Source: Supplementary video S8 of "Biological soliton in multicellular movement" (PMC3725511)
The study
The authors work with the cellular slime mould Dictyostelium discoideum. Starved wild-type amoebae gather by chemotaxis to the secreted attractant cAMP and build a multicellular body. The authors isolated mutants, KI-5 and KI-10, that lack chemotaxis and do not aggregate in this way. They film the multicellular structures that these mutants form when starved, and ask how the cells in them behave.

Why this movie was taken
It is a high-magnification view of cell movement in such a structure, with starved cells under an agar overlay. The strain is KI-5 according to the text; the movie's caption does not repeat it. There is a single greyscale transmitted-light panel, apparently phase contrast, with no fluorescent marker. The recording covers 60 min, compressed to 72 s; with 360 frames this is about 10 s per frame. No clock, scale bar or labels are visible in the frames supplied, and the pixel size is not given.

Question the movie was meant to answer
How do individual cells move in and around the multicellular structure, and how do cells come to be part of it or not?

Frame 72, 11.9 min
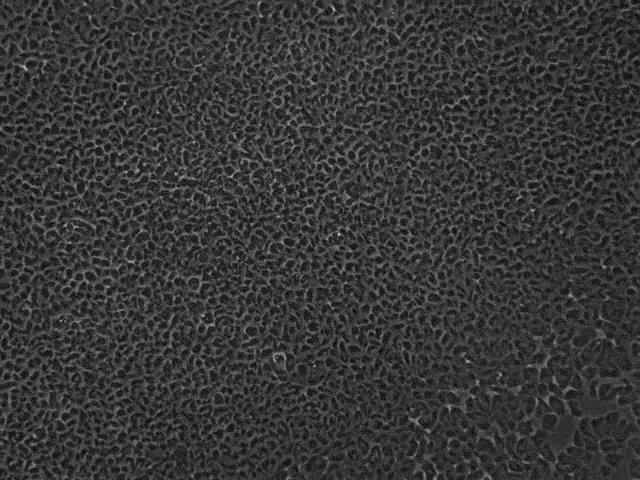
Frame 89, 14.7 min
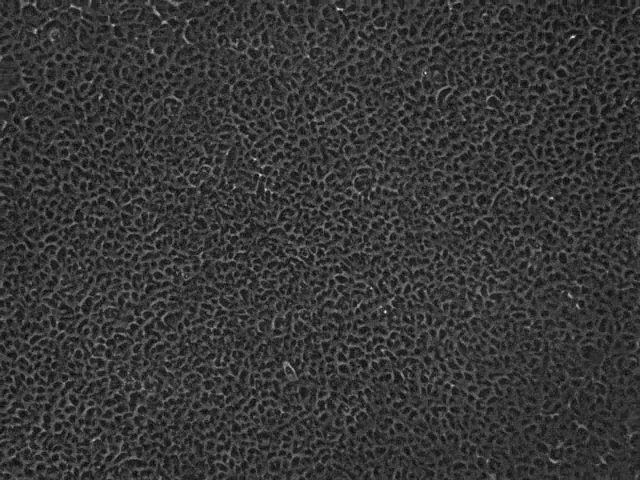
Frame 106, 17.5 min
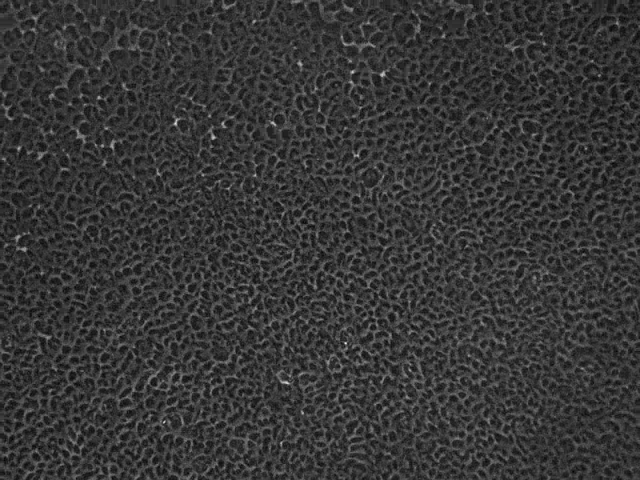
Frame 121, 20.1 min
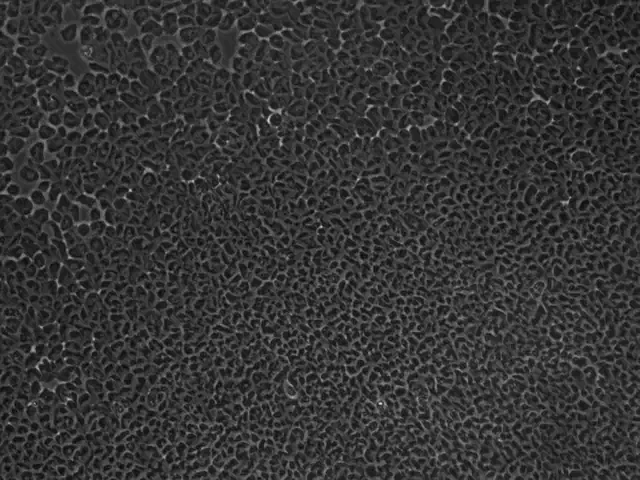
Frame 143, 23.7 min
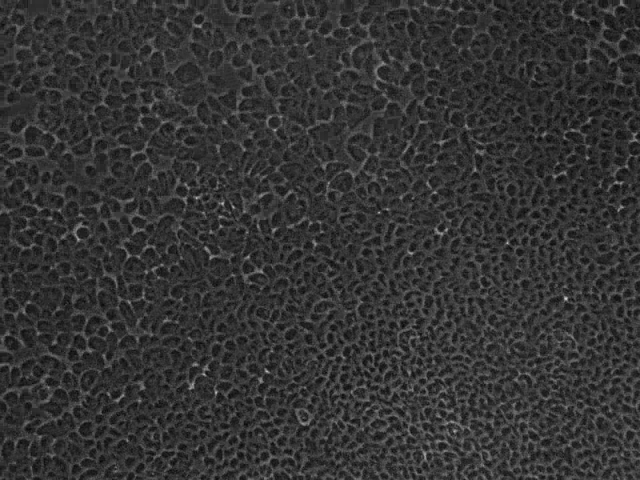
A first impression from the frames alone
Cells loosen at the rear without slowing, so the packed core may hold more than one flat layer can account for. Frames: the border moves at about three packed-cell widths per minute and the cells in the core at about two. The rear edge is at least as fast as the front, yet the first loosened cells keep the band's heading at about its speed. Inference: cell number must be conserved. At a steady front, speeds of 3 and 2 over a sheet with no net motion require about threefold higher number density in the core. At a steady rear, density can fall only if cells slow, diverge sideways or are not in steady state. If loosened cells keep the core's speed, their number per area should barely fall at first, yet they look much broader. The core may therefore be tall, squeezed or overlapping cells that flatten when released. Otherwise the rear slows slightly, or the collective turn spreads it. Loosening would then be first a change of cell shape or height and only later a loss of cells.

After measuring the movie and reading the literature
Band's rear loosens as cells lose alignment
In one moving band of slime mould cells, cells at the rear keep crawling at about the same pace but stop pointing the same way, so the sheet stretches forwards and sideways by about twofold, which is enough to explain the looser look without a hidden second layer, although layering itself was not seen or tested.

What cannot be tested comes first: one transmitted-light view shows neither cell height nor layers, and this is one band in one movie. The claim tested is narrower: does a flat sheet fail to account for the loosening? It does not.

The band is a pattern that cells pass through. Its front advances at about 5.2 px/frame and its rear at about 6, while packed cells move at about 3.3. The reader's speeds are right.

At the rear, patch tracking with a back-check and a mismatched-frame control splits the reader's statement in two. Total step length does not fall (3.7-3.9 in the core, 4.2-4.5 at the edge). Forward speed does: 3.5 in the core, 2.4-2.8 at the edge, 1.4 some 270 px behind. Order falls from about 0.95 to 0.45. Cells keep crawling but stop agreeing on a direction. Ahead of the front the same tracking gives zero mean motion, so it is not biased forward.

The flow also fans out. Stretching along travel and sideways spread are both positive through the loosening zone and near zero in the core; the front is compressive. Lengthwise errors are large far behind the edge. Carried with the measured flow, 8 of 8 overlapping patches grew 1.73-2.33 fold as they loosened; 3 of 3 core controls grew 3-12%. Slowing and diverging at the rear is what the reader said would refute the idea.

One result spoke against this: watershed counts fell less (1.22-1.86 fold) than area grew in all 8 patches, and blob counts showed still less contrast. I therefore tested the counter. Loose-zone images shrunk to a known 2.5-fold density read as only 1.47-1.53 or 1.58-1.65; the real core reads 1.54 and 1.66. The shortfall is what the counter gives without any hidden cells. The front speeds independently predict about 2.5. The calibration saturates, and at the stricter setting one ratio lies above it, so a modest overlap is not excluded. Bands on open agar show as relief and may be thicker; I claim nothing about them.

Why alignment is lost is untested. The source paper reports turnover and near-equal numbers joining and leaving (Fig. 3). The eLife study of KI cells reports a monolayer, a band faster than its cells, modest speed change and loss of order outside. What is left is a measured sideways spread at a gradual rear in one band. It is ordinary, so I score it low.

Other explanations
1) Reader's hidden capacity (overlapping or stacked core cells). For: raw count fall below area growth in 8 of 8 patches; SLSs show as relief on open agar in Fig. 1, so bands there may be thicker. Against: the shortfall is what the counting method gives for a known 2.5x single-layer density; the reader's own refuter, slowing and divergence at the rear, is present; a later paper describes a KI monolayer under agar. Likelihood 0.12.
2) One layer of taller, squeezed cells. Compatible with the best explanation; footprint must shrink as density rises. In S10 the in-band excess of RFP spots rises from about 4x to above 10x with brightness threshold, so labelled cells look brighter in the band, but defocus and compression confound it. Height untested.
3) Non-steady band: rear about 6.0, front about 5.2, measured at different times. Contributes little.
4) Drift, focus or decoding artefact: drift cannot give zero motion ahead and 3.3 px/frame in the core together; no repeats. Below 0.05.

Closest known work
PMC7213982 (opened; figures not viewed), eLife 2020, KI cells, nearest. Same: band under agar described as a monolayer, packed without extra space; band 0.5 um/s against cells 0.38 inside and 0.30 outside; polar order about 0.8 inside, below 0.4 outside; cells join at the front and leave at the back. Differs: in the passages read, no sideways divergence or patch expansion at the rear. That measurement, in one band, is all that is left as new here.
PMC13710842 (opened by keyword), KI spirals: bands recruit at the leading and release at the trailing edge; multilayers not excluded only near the dense source.
PMC3725511 (opened): the source.

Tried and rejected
Fixed-scale and multi-scale blob counts give core-to-loose ratios of only about 1.2-1.4; this goes against my reading, but the overlays show several spots per broad cell. Autocorrelation length gives about 1.7 by its square; good for locating edges, poor as density because texture inside cells adds to it. Raw watershed gives about 1.6; kept only with calibration. Eye estimates from enlarged windows, about 80-95 core, 30-45 behind and 20-33 ahead per 90x90 px, were not blinded or marked cell by cell, so they are support only. Window correlation velocity replaced by patch tracking with a back-check. RFP spot density in S10 depends on threshold. Tests that cannot be run here: nuclear counts, confocal height, a second band at this magnification.

